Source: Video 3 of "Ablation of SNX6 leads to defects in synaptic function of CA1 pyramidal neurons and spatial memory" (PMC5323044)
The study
SNX6 was already known as an adaptor that links the microtubule motor dynein-dynactin to cargo vesicles. The authors use brain-specific Snx6 knockout mice and cultured hippocampal neurons to ask what SNX6 does in neurons, including whether it has a role in how the postsynaptic scaffold protein Homer1b/c is distributed in dendrites.

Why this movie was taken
It is one of the live recordings of the two proteins together, here in distal dendrites. Cultured mouse hippocampal neurons co-express mEmerald-Homer1c (green) and mCherry-SNX6 (red); no knockout or drug treatment is stated. Three panels show the same field: merge (left), Homer1c (middle), SNX6 (right). Imaging is by TIRF microscopy at 2 frames/s; the printed clock runs from 0 to 277 s, and playback is sped up. White and yellow arrowheads are marks added by the authors to point out two places to watch. Scale bar 2 µm.

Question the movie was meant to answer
How do Homer1c and SNX6 signals behave over time in distal dendrites, and how do the two relate to each other?

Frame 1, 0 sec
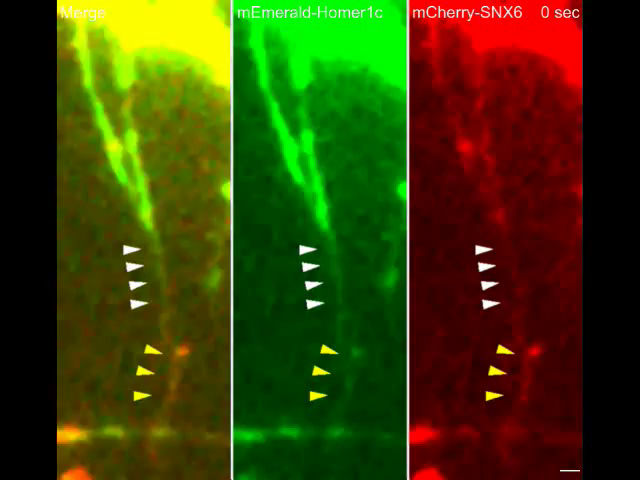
A cultured hippocampal neuron is extending thin dendritic branches away from a very bright region that is probably its cell body, and the question is how the postsynaptic scaffold Homer1c is distributed so far out. Homer1b/c tetramers link Shank to metabotropic glutamate receptors and IP3 receptors in spines, so distal branches need a supply. SNX6 is known from other work to bind the p150Glued subunit of dynactin, coupling dynein to membrane vesicles. Because dendritic microtubules have mixed polarity, a dynein-driven vesicle could travel either outward or toward the soma. The movie tests whether Homer1c and SNX6 move as one unit, or merely occupy the same dendrite.

At the start, Homer1c fills the thicker proximal stretches strongly and nearly continuously, then drops sharply where the process thins. SNX6 is weaker there but gathers in spots, one lying within a Homer1c-rich branch. Farther out, beside the first yellow arrowhead, a compact SNX6 punctum coincides with a faint Homer1c spot, a candidate shared carrier. The stretch beside the white arrowheads holds no distinct punctum yet. A crossing process carries Homer1c clusters, possibly synaptic, with uneven SNX6. Overlap in one frame cannot show association, especially where Homer1c is diffuse; joint movement would be stronger evidence.

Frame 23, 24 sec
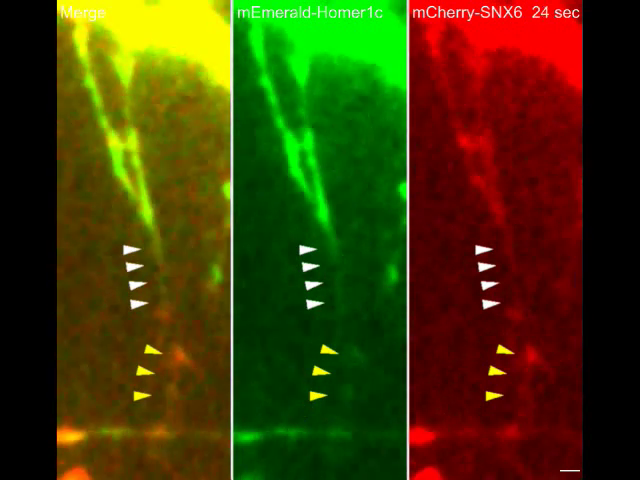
The candidate carrier beside the first yellow arrowhead stays within a fraction of a micrometre of its place for 24 s, so it is paused or tethered rather than being hauled. In other cells, a vesicle driven by active dynein typically covers about a micrometre per second and would have left this stretch. The SNX6 punctum stays compact for about 15 s, then loses nearly half its peak signal and grows a short tail to one side, off the line of the dendrite. That could be a membrane tubule, since SNX-BAR proteins bind curved membrane, or material entering a side protrusion, or a focus change. Homer1c stays with the punctum but weakens over the same seconds, so staying together is only weak support for a shared carrier.

A second, dimmer SNX6 spot, detectable from the first seconds a little over a micrometre beyond the last white arrowhead, becomes clearer by 24 s. Homer1c reaches it only as a faint thread. Nearer the soma, SNX6 persists where the two Homer1c-rich branches touch, and both proteins bridge them throughout. No directed joint run is visible yet.

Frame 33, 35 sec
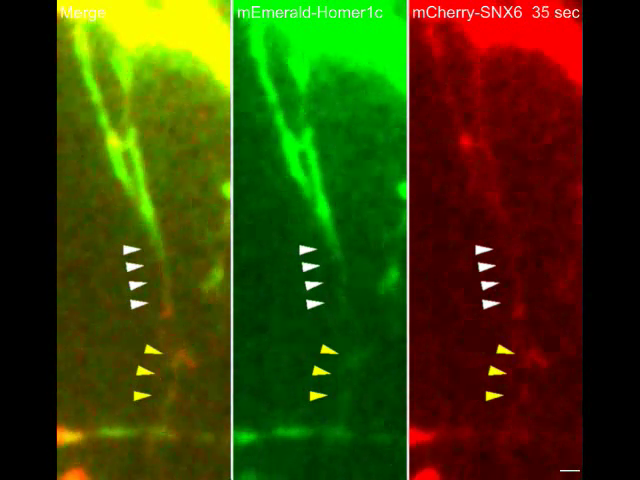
The SNX6 structure beyond the last white arrowhead now shifts slightly, about half a micrometre toward the soma between 24 and 35 s, while staying compact. That is some 0.04 µm/s, far below the pace of an unhindered dynein run, so a motor working against a tether or opposing motors would fit, as would a small movement of the process itself. One step this short cannot separate them. Homer1c forms only a faint, thin thread that fades out just past the SNX6 spot, with no matching punctum, so a shared cargo is not shown here.

The carrier beside the first yellow arrowhead stays put while its SNX6 spreads into the sideways tail and the compact part dims. That fits a flexible tubular membrane or several small vesicles, but focus changes could contribute. Its Homer1c remains weak.

Nearer the soma, SNX6 persists at one site on a Homer1c-rich branch, while the SNX6 linking the two branches comes and goes over a steady Homer1c bridge. The SNX6 link is therefore probably fluctuating locally, with no sign of transfer between branches.

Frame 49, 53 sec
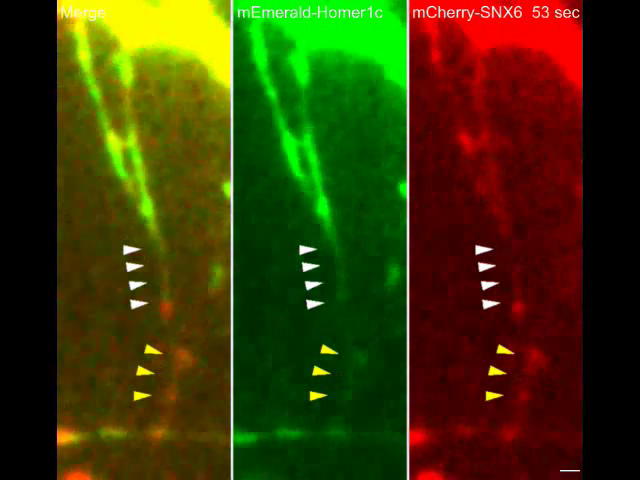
The SNX6 structure beyond the last white arrowhead creeps on toward the soma, by a further 0.4 µm or so between 35 and 44 s, and then holds to 53 s. It dims slightly at about 44 s and is compact and clear again at 53 s, now only a few tenths of a micrometre beyond the last arrowhead. Membrane gathering or a small height change in the TIRF field would explain the change in brightness. The Homer1c thread now ends in a faint thickening about half a micrometre on the somaward side of the SNX6 peak, so the two meet at the thread's end but do not share a clear punctum.

The carrier beside the first yellow arrowhead stays in place, with weak Homer1c. A small SNX6 spot is clearer beside the last yellow arrowhead, but no run links it to that carrier, so it may be a separate resident structure.

Nearer the soma, SNX6 keeps redistributing around the branch contact while the Homer1c pattern barely changes. Such different dynamics suggest that much of the Homer1c there is not bound to SNX6 carriers.

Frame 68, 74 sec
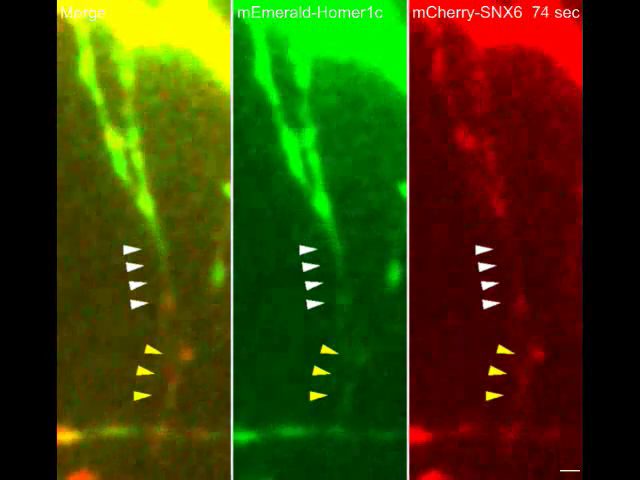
The SNX6 structure by the white arrowheads wavers rather than running: it slips back outward by about a quarter of a micrometre by 62 s, then returns somaward and is level with the last arrowhead at 74 s. Even so, it now lies about 1.4 µm closer to the soma than at the start, a net creep of roughly 0.02 µm/s. Back-and-forth motion would suit opposing motors or an elastic tether, and a slackening process would also fit. The Homer1c thread ends close to it, in a faint thickening slightly nearer the soma, so thread end and SNX6 have retreated together.

The carrier beside the first yellow arrowhead changes shape within a fraction of a micrometre of one place. Its faint Homer1c does not brighten as SNX6 condenses, so the two are not visibly concentrating together.

Nearer the soma, an SNX6 spot appears at 60 s in the Homer1c-rich swelling before the white arrowheads, with streakier SNX6 there by 74 s. Homer1c in the swelling stays nearly constant, but the Homer1c bridge between the two branches thins while SNX6 still spans it.

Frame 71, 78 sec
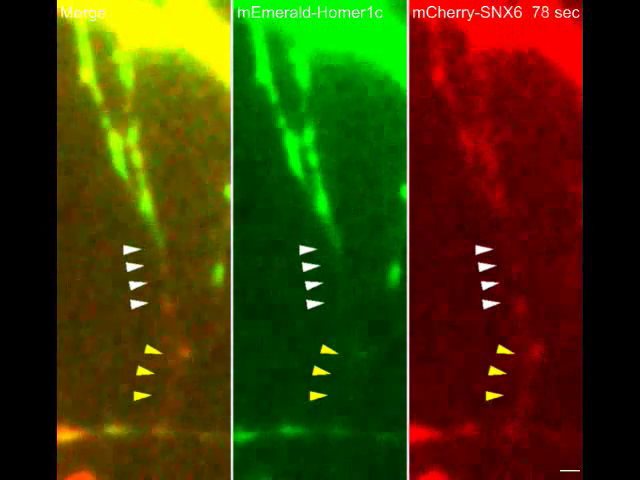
SNX6 carriers in the distal dendrite do not move measurably over these 4 s, but Homer1c shows a hint of local enrichment with one of them. A faint Homer1c spot lies at the end of the thread, just on the somaward side of the SNX6 structure level with the last white arrowhead, through 77 s, then sinks into background by 78 s while SNX6 remains. Homer1c could have been loosely attached and released, but the Homer1c thread and proximal branches also look thinner at 78 s, so a focus change is at least as likely. The carrier beside the first yellow arrowhead keeps its place, with Homer1c barely detectable.

Nearer the soma, SNX6 at the branch contact loosens from a compact spot into a diffuse patch across the two branches, without a corresponding spread of Homer1c. Small vesicles dispersing or a membrane tubule extending would fit. No joint run is visible within so short a time.

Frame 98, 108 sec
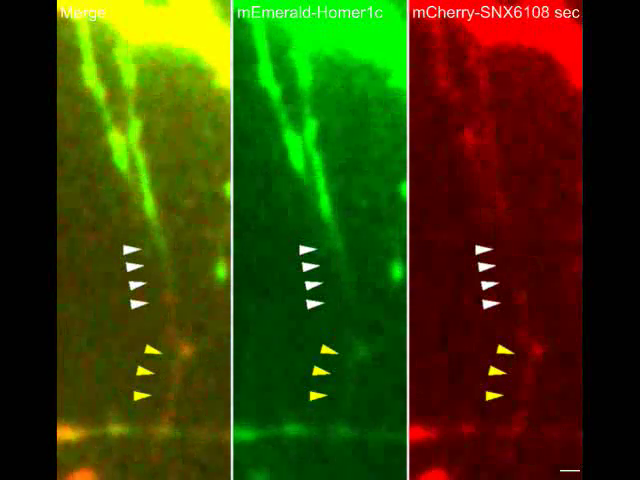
The SNX6 structure by the white arrowheads creeps on toward the soma, by about half a micrometre between 78 and 108 s, and now lies just inside the last arrowhead. It is compact until 88 s, then dims and trails a faint streak outward along the dendrite. A membrane tubule drawn out behind a slowly pulled carrier would fit, as would small vesicles dispersing. The Homer1c thread still ends close to it, without a lasting punctum, so the thread's end keeps pace with SNX6.

The carrier beside the first yellow arrowhead stays within a fraction of a micrometre, and its faint Homer1c is present throughout and somewhat clearer by 107 s. This repeated co-residence strengthens the case for a shared structure, though not for joint transport.

Nearer the soma, the SNX6 patch at the branch contact resolves by about 90 s into a focus on each branch. The Homer1c bridge there keeps thinning, and the outer stretch of one branch loses much of its Homer1c. The branches may be separating or lifting out of the TIRF field.

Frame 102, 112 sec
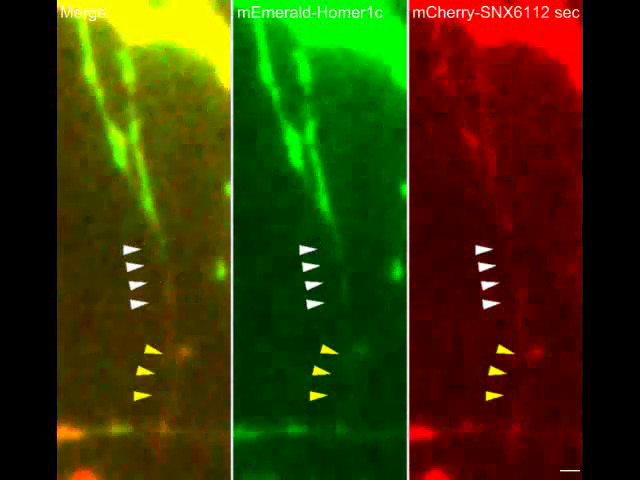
SNX6 near the soma flickers between arrangements over these 4 s, with no directed movement. At the branch contact it forms a forked pattern along both branches at 111 s, then a streak along one branch by 112 s. Farther out, SNX6 lines the tip of the Homer1c-rich stretch, and its outer limit is about a micrometre farther out in some frames than in others, with no steady advance. This would suit small SNX6 membranes entering and leaving the thin TIRF layer, and the signal is faint enough for noise to contribute. Homer1c shows no matching punctum or advance.

The carrier beside the first yellow arrowhead stays parked. Its SNX6 is strongest at 109 s, Homer1c is clearest at 109–110 s, and both are weaker by 112 s. This supports co-residence, though a height change in the TIRF field could dim both. By the last white arrowheads, SNX6 is a thin streak whose somaward end lies just inside the last arrowhead, where the faint Homer1c thread also stops. No joint run is established.

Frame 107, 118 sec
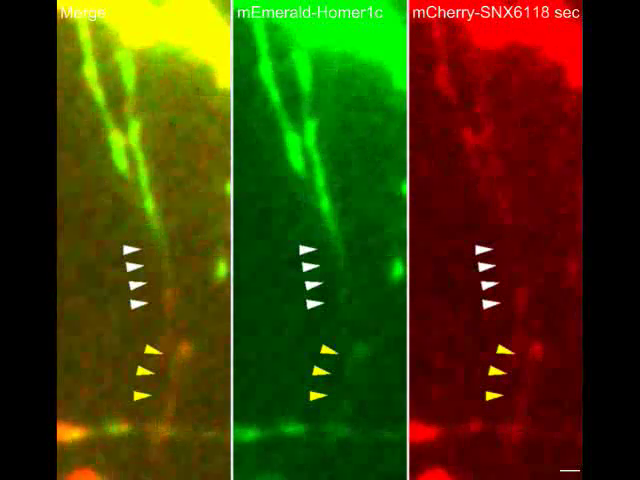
The SNX6 structure by the last white arrowheads takes another small step toward the soma, about 0.3 µm, and the faint Homer1c thread still ends beside it. Near the soma, the SNX6 limit at the tip of the Homer1c-rich branch falls back and recovers within seconds, which is local fluctuation, not a carrier run.

The carrier beside the first yellow arrowhead stays put. Beyond it, faint SNX6 lies along the process toward the crossing neurite, as it has on and off since the start, and from about 115 s it is somewhat easier to see. Small vesicles, a membrane tubule, or diffuse SNX6 coming into the TIRF field are all possible; no punctum leaves the carrier. Homer1c remains with the punctum, clearest at 113–114 s, and does not visibly follow the streak.

At the branch contact, SNX6 re-forms a fork across both branches by 115 s and keeps it, while the main Homer1c beads barely change. Co-residence is reinforced; joint transport is not.

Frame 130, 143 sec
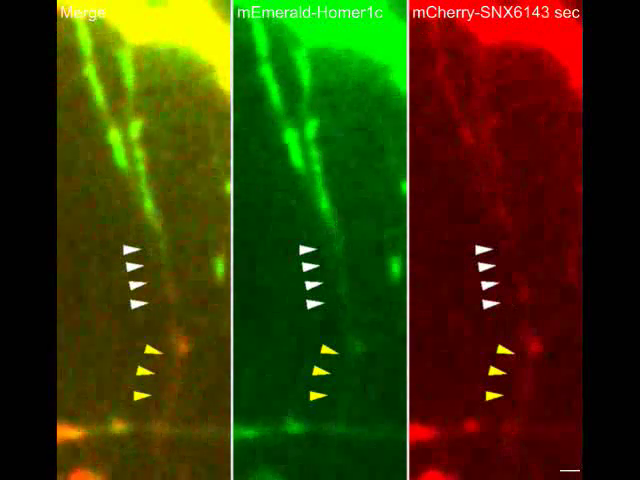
The SNX6 carrier beside the first yellow arrowhead keeps its Homer1c for another 25 s while shifting only about 0.4 µm toward the soma, so their pairing now looks like lasting co-residence on a held structure. Homer1c remains a faint spot there while SNX6 shifts from compact at 127 s to elongated at 134 s and back to compact by 139 s. SNX6 along the process beyond it lingers without a punctum travelling along it, which favours tubules or diffuse SNX6 in the TIRF field over a departing vesicle.

Beside the last white arrowheads, the SNX6 creep pauses. SNX6 shrinks to a small spot midway between the last two arrowheads by 143 s, and Homer1c is still only a thread ending near it. On the crossing process, SNX6 has become a clearer spot on a Homer1c cluster, a second site where the two overlap.

Near the soma, SNX6 gathers at the branch contact by 131 s, then lines one branch. The Homer1c bridge between the branches is now weak, while the main beads persist. Joint transport remains unshown.

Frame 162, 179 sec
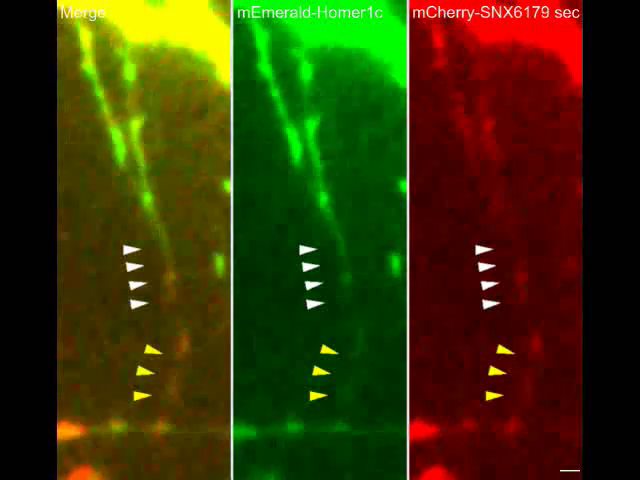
SNX6 at the white-arrowhead stretch now moves clearly toward the soma, and Homer1c joins it on the way. Between 143 and 179 s SNX6 advances about 1.6 µm, at roughly 0.045 µm/s, its fastest sustained shift so far. From about 160 s a Homer1c spot emerges from the thread at the same place, and by 179 s it is distinct between the second and third arrowheads, having moved somaward with SNX6. Homer1c could be loading onto the SNX6 structure or gathering as the thread shortens behind it. A motor pulling against resistance would fit; so would shortening of the process, although the proximal Homer1c bead hardly moves.

The carrier beside the first yellow arrowhead is fairly still; its Homer1c is visible at 155–167 s, then both signals weaken. Over the recording it has eased about a micrometre somaward. SNX6 keeps its place where the dendrite meets the crossing process, and Homer1c there brightens briefly at 155–175 s. No punctum can be followed between the two, so delivery is unproven.

Near the soma, SNX6 rearranges again while Homer1c keeps its main beads.

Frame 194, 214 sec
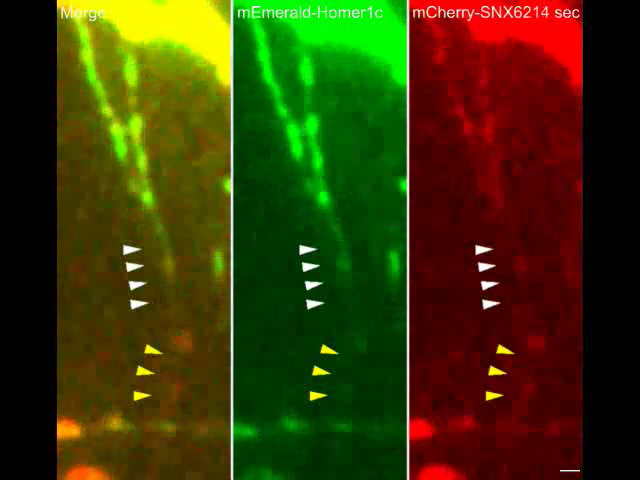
Homer1c and SNX6 keep shifting together at the white-arrowhead stretch, so the joint movement is sustained. The Homer1c spot starts between the second and third arrowheads at 179 s and is level with the second, or just past it, by 209–214 s, more than a micrometre closer to the soma. SNX6 overlaps it throughout, sometimes with a tail, but is faint by 214 s. The neighbouring proximal Homer1c bead keeps its position, arguing against whole-field drift.

At 0.03–0.04 µm/s this is far slower than a typical dynein run. Brief pulls interrupted by tethering or opposing motors would fit, and so would a reshaping membrane or retraction of the Homer1c thread. Direction alone cannot identify the motor in a mixed-polarity dendrite, where dynein can in principle move cargo either way (PMC10035078).

The carrier beside the first yellow arrowhead stays parked with intermittent Homer1c. SNX6 beyond it briefly gathers beside the last yellow arrowhead at 209 s, without a traceable run. The SNX6 gathering at the crossing process fades, so lasting delivery there is not supported.

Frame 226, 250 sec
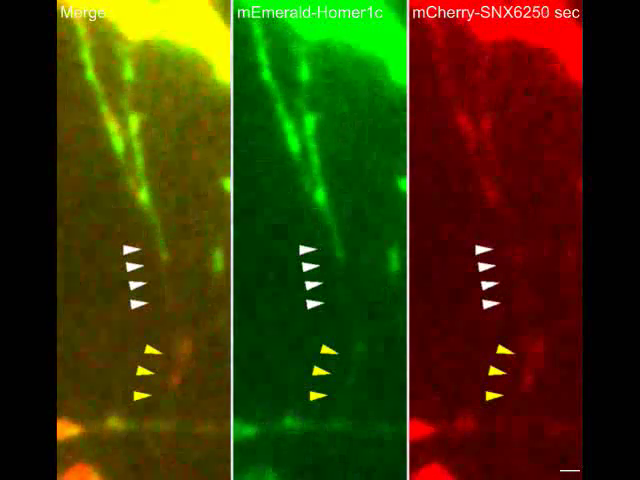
Homer1c and SNX6 continue their slow joint shift toward the soma at the white-arrowhead stretch, which strengthens the case that they occupy one structure. The pair goes from about the second arrowhead at 214 s to just short of the first by 250 s, a little over a micrometre at a steady 0.03–0.04 µm/s. SNX6 overlaps Homer1c, clearest at 220–238 s, then fades, while the Homer1c spot grows brighter. The dendrite also sways sideways by about half a micrometre, but the proximal Homer1c bead does not move somaward with the spot. Motor pulling against a tether would fit; retraction of the Homer1c thread that ends in this spot remains possible.

Past the parked yellow-arrowhead carrier, SNX6 forms a streak from 220 s. Its outer gathering moves about 1.5 µm somaward, from beside the last arrowhead at 224–227 s to nearer the second by 250 s. A very faint Homer1c spot moves with it, so this is probably a second joint shift.

Near the soma, SNX6 briefly gathers beside the proximal Homer1c bead at 244 s, then disperses.

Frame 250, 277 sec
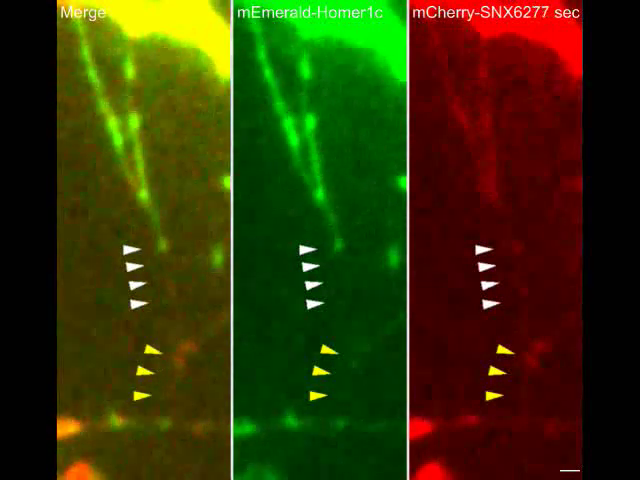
Homer1c and SNX6 end their slow joint shift by the first white arrowhead, the movie's best evidence that they travel as one unit. They cover a last half micrometre or so, more slowly than before, ending level with the arrowhead or just past it. SNX6 overlaps faintly throughout, while the proximal Homer1c bead barely moves. Since 179 s the pair has covered about 3 µm, at roughly 0.03 µm/s. Dynein, perhaps recruited through SNX6, could pull this slowly against resistance. The Homer1c thread between bead and spot has shortened and brightened, which leaves retraction possible. Faint SNX6 still runs along the process beyond the spot, so the dendrite itself has not simply withdrawn to this point.

Farther out, the outer SNX6 gathering moves nearly 2 µm somaward, from near the second yellow arrowhead to just beyond the parked carrier, and condenses into a second spot beside it by about 270 s. Its very faint Homer1c moves with it. At about 0.07 µm/s this second shift is faster, and the streak beyond it empties, so a vesicle or a shortening tubule would fit.

Near the soma, SNX6 keeps rearranging around stable Homer1c beads, so only a small Homer1c fraction appears to be mobile with SNX6.

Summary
Homer1c is a postsynaptic scaffold that distal dendrites must obtain from elsewhere. SNX6 links dynein-dynactin to vesicles in other cells, through p150Glued (PMC2714578), so it could help move Homer1c. Here most Homer1c fills or beads the proximal branches, while SNX6 repeatedly gathers and spreads around it. Farther out, an SNX6 punctum by the first yellow arrowhead stays nearly parked with weak Homer1c, easing only about a micrometre somaward. A second SNX6 structure starts over a micrometre beyond the last white arrowhead and creeps toward the soma from about 24 s, with pauses and a brief reversal. It covers about 7 µm by 277 s. A faint Homer1c thread ends near it from early on, and from about 160 s a Homer1c spot forms on it. The pair then moves together, about 3 µm after 179 s at roughly 0.03 µm/s. From about 227 s an outer SNX6 gathering with very faint Homer1c moves more than 3 µm to the parked yellow-arrowhead site, at about 0.07 µm/s. Slow pulling by dynein against resistance would fit, but no motor was imaged or inhibited.

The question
The movie answers this partly. Homer1c and SNX6 share some distal structures, and one pair clearly, a second probably, shifts slowly toward the soma together. The 179 and 277 s frames show this best, with 214 and 250 s between them. Nearby landmarks moved up to about 1.8 µm over the whole movie but only about half a micrometre or less after 179 s, so drift does not explain the late shift. The relation is not fixed: before about 160 s SNX6 moves with only a thread end of Homer1c, and most proximal Homer1c does not follow SNX6 rearrangements. The movie does not show binding, that SNX6 drives the movement, or delivery outward. Retraction of the Homer1c thread remains possible; faint SNX6 still lines the process beyond the spot, which argues against withdrawal of the whole dendrite.

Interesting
1. The SNX6 structure is present and moving long before a Homer1c spot is clear. The Homer1c spot then brightens about threefold while SNX6 does not. Homer1c may load onto existing SNX6 membranes, or the shortening thread may be compacting, since total Homer1c between the proximal bead and the spot does not rise. I am confident of the order seen, not of its cause. Photoactivated Homer1c would separate these.

2. The joint shifts are at least ten times slower than typical dynein runs. Tethering, opposing motors or a retracting thread could explain it. I am fairly sure of the speed, unsure of the cause. Acute dynein inhibition, with membrane and microtubule markers, would separate these.

3. Homer1c in the proximal branches becomes thinner and more beaded. The Homer1c bridge between the two branches weakens from about 60 s, and one branch's bright part shortens by 3–4 µm, mostly before 150 s, while the other's end bead moves about 1.7 µm somaward. The processes may be contracting or reacting to stress, though focus and bleaching could contribute. Confidence is moderate for the change, low for its cause. An inert volume marker, fixed landmarks and lower light doses would test this.

